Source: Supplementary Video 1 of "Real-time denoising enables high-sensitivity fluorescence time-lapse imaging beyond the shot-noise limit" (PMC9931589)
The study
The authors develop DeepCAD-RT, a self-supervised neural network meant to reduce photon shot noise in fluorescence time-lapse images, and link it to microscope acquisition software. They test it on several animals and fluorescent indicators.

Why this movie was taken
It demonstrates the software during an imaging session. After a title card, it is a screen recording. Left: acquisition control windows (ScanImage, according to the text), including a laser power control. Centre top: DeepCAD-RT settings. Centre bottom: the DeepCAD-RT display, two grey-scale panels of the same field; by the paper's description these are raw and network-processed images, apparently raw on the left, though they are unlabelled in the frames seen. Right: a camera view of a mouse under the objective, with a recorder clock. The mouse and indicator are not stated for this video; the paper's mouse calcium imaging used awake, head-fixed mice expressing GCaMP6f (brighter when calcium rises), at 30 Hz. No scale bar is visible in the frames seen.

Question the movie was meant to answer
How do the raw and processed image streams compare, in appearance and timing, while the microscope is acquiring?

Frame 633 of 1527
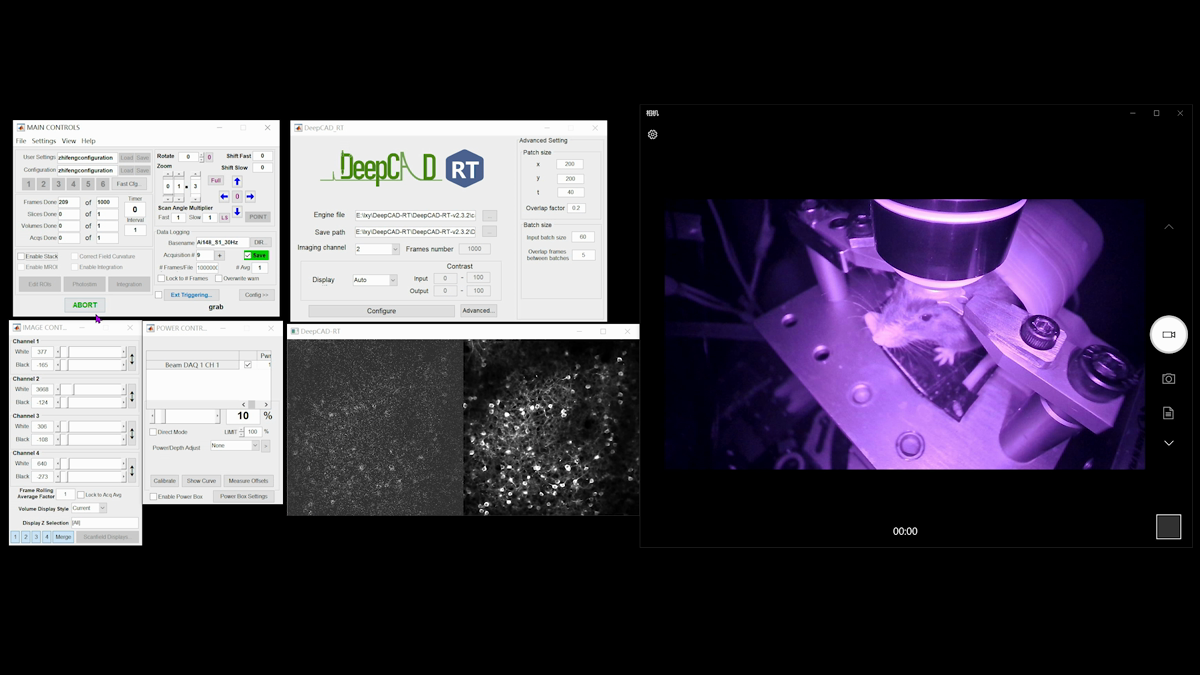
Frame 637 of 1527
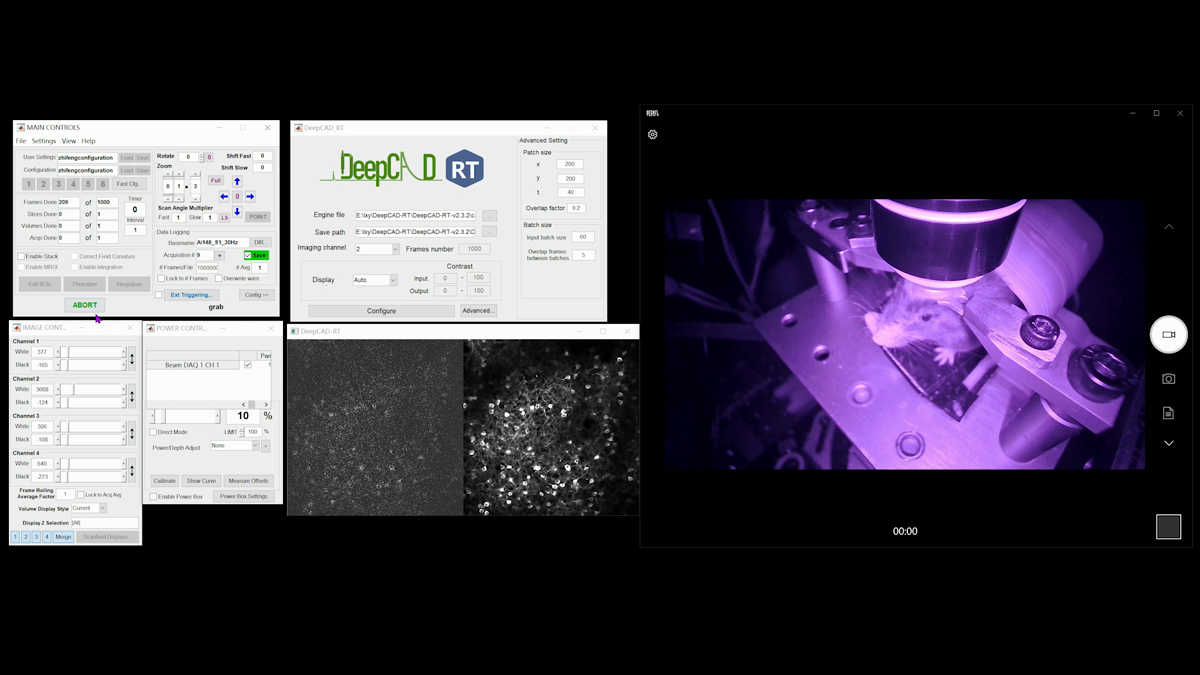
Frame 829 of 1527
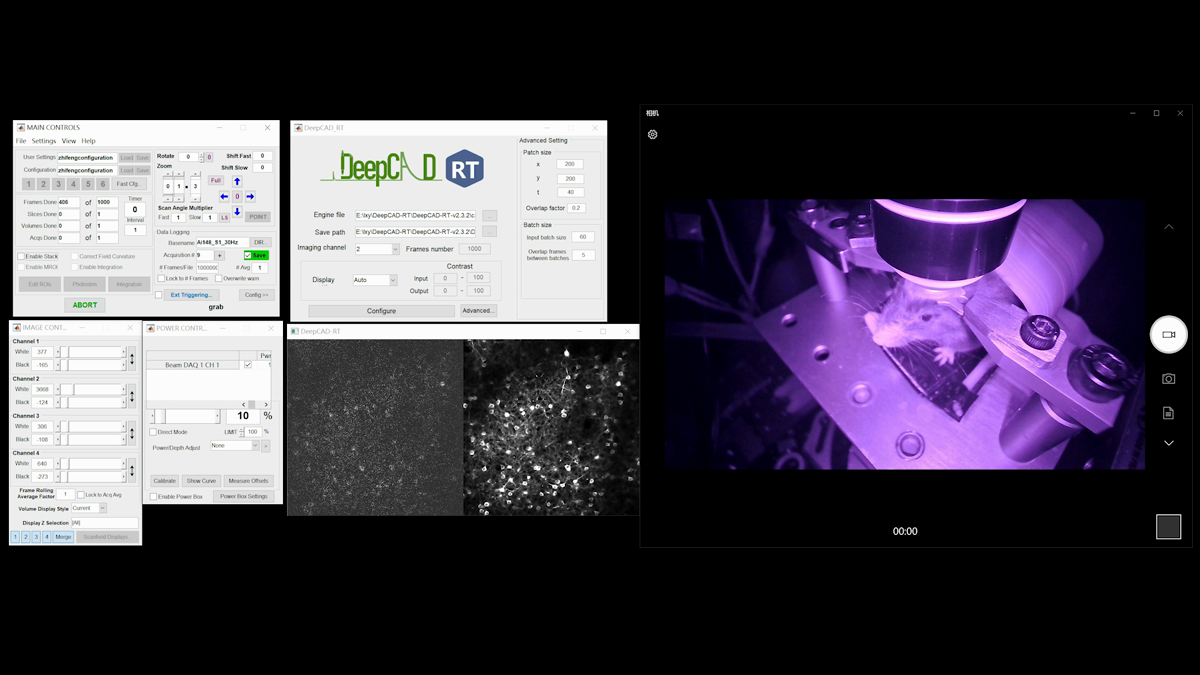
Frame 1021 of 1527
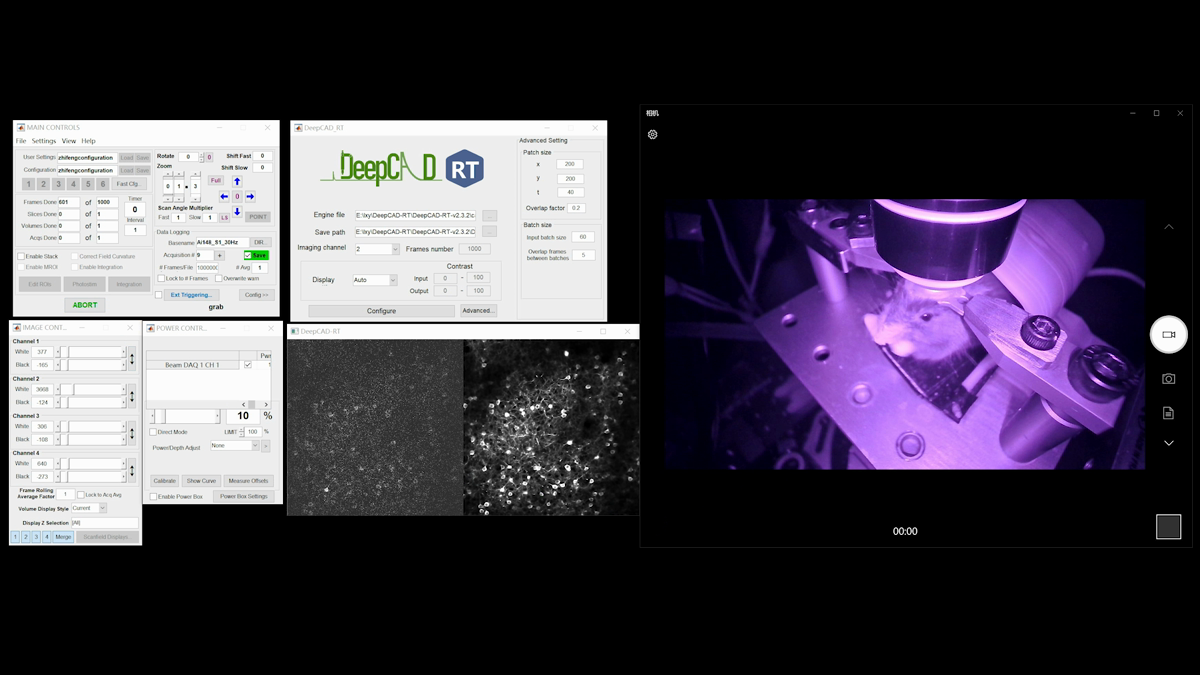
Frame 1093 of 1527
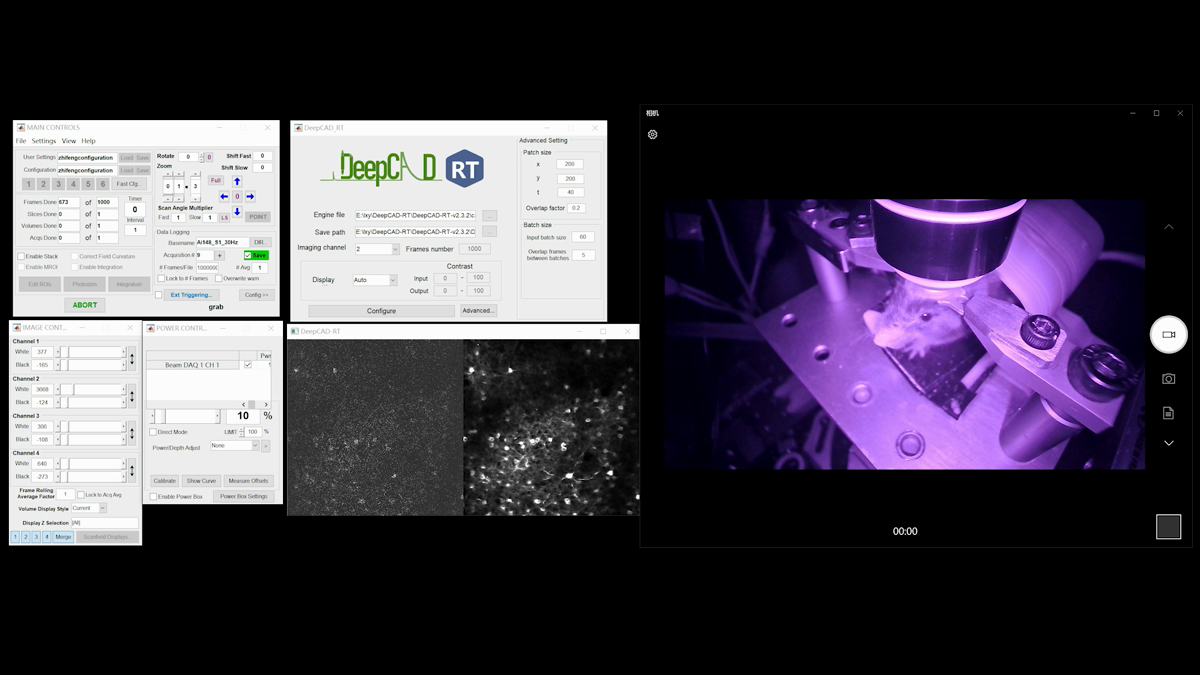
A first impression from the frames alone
The processed image leads its raw counterpart by about a quarter to a third of a second. Seen in the notes: matching rises of several somata, and the field steps, appear earlier in the processed panel, although both panels resume and freeze together. A processed image cannot truly precede its input. Inference, two possible causes: (a) the panels show different frame indices, for example because overlap frames are trimmed from one stream only; (b) the network uses later frames and blends future signal into the present, so onsets appear early. The two predict different decays: an index offset moves onset and decay alike, while temporal blending advances onset and prolongs decay. The second would distort estimates of when neurons fire.

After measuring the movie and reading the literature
Denoised display runs ahead of its raw panel
In the authors' live demonstration the cleaned-up image shows cell flashes and brain movements about 0.2 seconds before the raw image beside it, probably because the two panels show different frame numbers and not because the network foresees activity.

The movie shows flashing neurons in a mouse brain, raw at left and network-processed at right. The first reader said that the processed panel shows events first. It does: 101 of 101 measured spots lead, by a median of 7 file frames, about 0.23 s by the on-screen frame counter and the 30 Hz data name. Noise-matched traces without a lag return zero. All four abrupt field shifts, probably brain movement, also appear first in the processed panel. At frame 1066 the processed image is 96% in the new state while the raw image is still in the old one. Both panels change together at 180 of 180 updates, so this is not uneven refreshing.

The cause is inferred, not seen. The saved files, the code and a synthetic flash test are out of reach. The reader expected onset and decay to decide between different frame numbers and blending of future signal. Here they do not: events picked in processed traces lead equally at onset and decay (7.2 and 6.7 frames), but events picked in raw traces lead by 8.0 and 2.4. Simulation shows that a shift with modest blur and a one-sided look-ahead give similar patterns, and neither reproduces all four numbers. Fits favour shift plus blur only narrowly over one-sided look-ahead, in 41 of 53 cells and 19 of 26 held out, and by 0.050 against 0.061 error on field steps. They do rule out symmetric blending with no shift, and a shift with no blur fits worse as well.

The main discriminator is outside this movie. In four of four offline videos from the same method, one from mouse GCaMP6f spines, denoised and raw align at zero lag, and the network diagram has no one-sided element. So the network itself probably does not advance signals, and the live display probably pairs different frame numbers. I put this at 80%. Causality is not broken, because display starts only when the counter reads about 147. Where seven frames come from is unresolved: overlap frames are trimmed, but the visible settings do not give seven.

The paper says the streams are aligned and shown synchronously, and the figures of the live system (Fig. 1, Extended Data Figs. 1 and 8) plot no raw-versus-denoised timing. No paper in five searches reports the offset.

Conclusion: a real display artefact in one recording. It matters for pairing live panels by eye and is not evidence that DeepCAD-RT distorts neuronal timing.

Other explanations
1. Future signal blended into the present as the sole cause (reader's b), in one-sided form: about 14%. For: fits nearly as well (r 0.789 vs 0.805; step RMSE 0.061 vs 0.050; 12 of 53 ROIs prefer it), and similar onset/decay predictions. Against: lag 0 in 4 of 4 offline videos; no one-sided element in the network diagram. Symmetric blending without an offset fails: it predicts a decay lag of +5.6 to +7.4 frames, whereas decay leads.
2. Separate panel refresh or recorder tearing: about 2%. Against: 180 of 180 updates simultaneous; constant sign in 101 of 101 ROIs.
3. Noise or thresholding makes raw onsets look late: about 2%. Against: noise-matched zero-lag controls give 0; field steps are sharp in raw.
4. Editing of one panel: about 2%. Against: both sit in one window and freeze together.

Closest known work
Nearest, opened: PMC9931589 (source). Same software; describes overlap trimming but claims alignment and reports no offset.
PMC10555843 (SUPPORT, passages opened): DeepCAD-RT and DeepInterpolation predict a frame from temporally adjacent frames and are biased when signals are faster than the frame rate. Same topic as the rival; no fixed lead of a live display.
PMC12552699 (FAST, passages opened): real-time denoiser compared with DeepCAD-RT, discusses pipeline latency; no raw/denoised offset in the passages read.
PMC11519979 and PMC10766531: openings of abstracts only.
Left as new: only the measured offset of about 7 frames in this one live recording. Five searches found no report of it; software repositories and issue trackers were not reachable.

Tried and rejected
- Onset vs decay as the deciding test: simulations show that it does not separate shift + blur from one-sided look-ahead, and each trigger biases its own panel.
- Field steps as the deciding test: raw step times are known only to 6-9 file frames, and the box look-ahead fits nearly as well.
- Displacement against one template worked only for the first step; replaced by local before/after templates.
- Automatic counter reading failed; read from enlarged crops.
- Deriving the offset from settings: seams and stalls recur about every 70-75 file frames, not 60-5=55, and the batch digit is blurred.
- Reopening the main file at full frame rate was refused, so timing rests on every third frame.

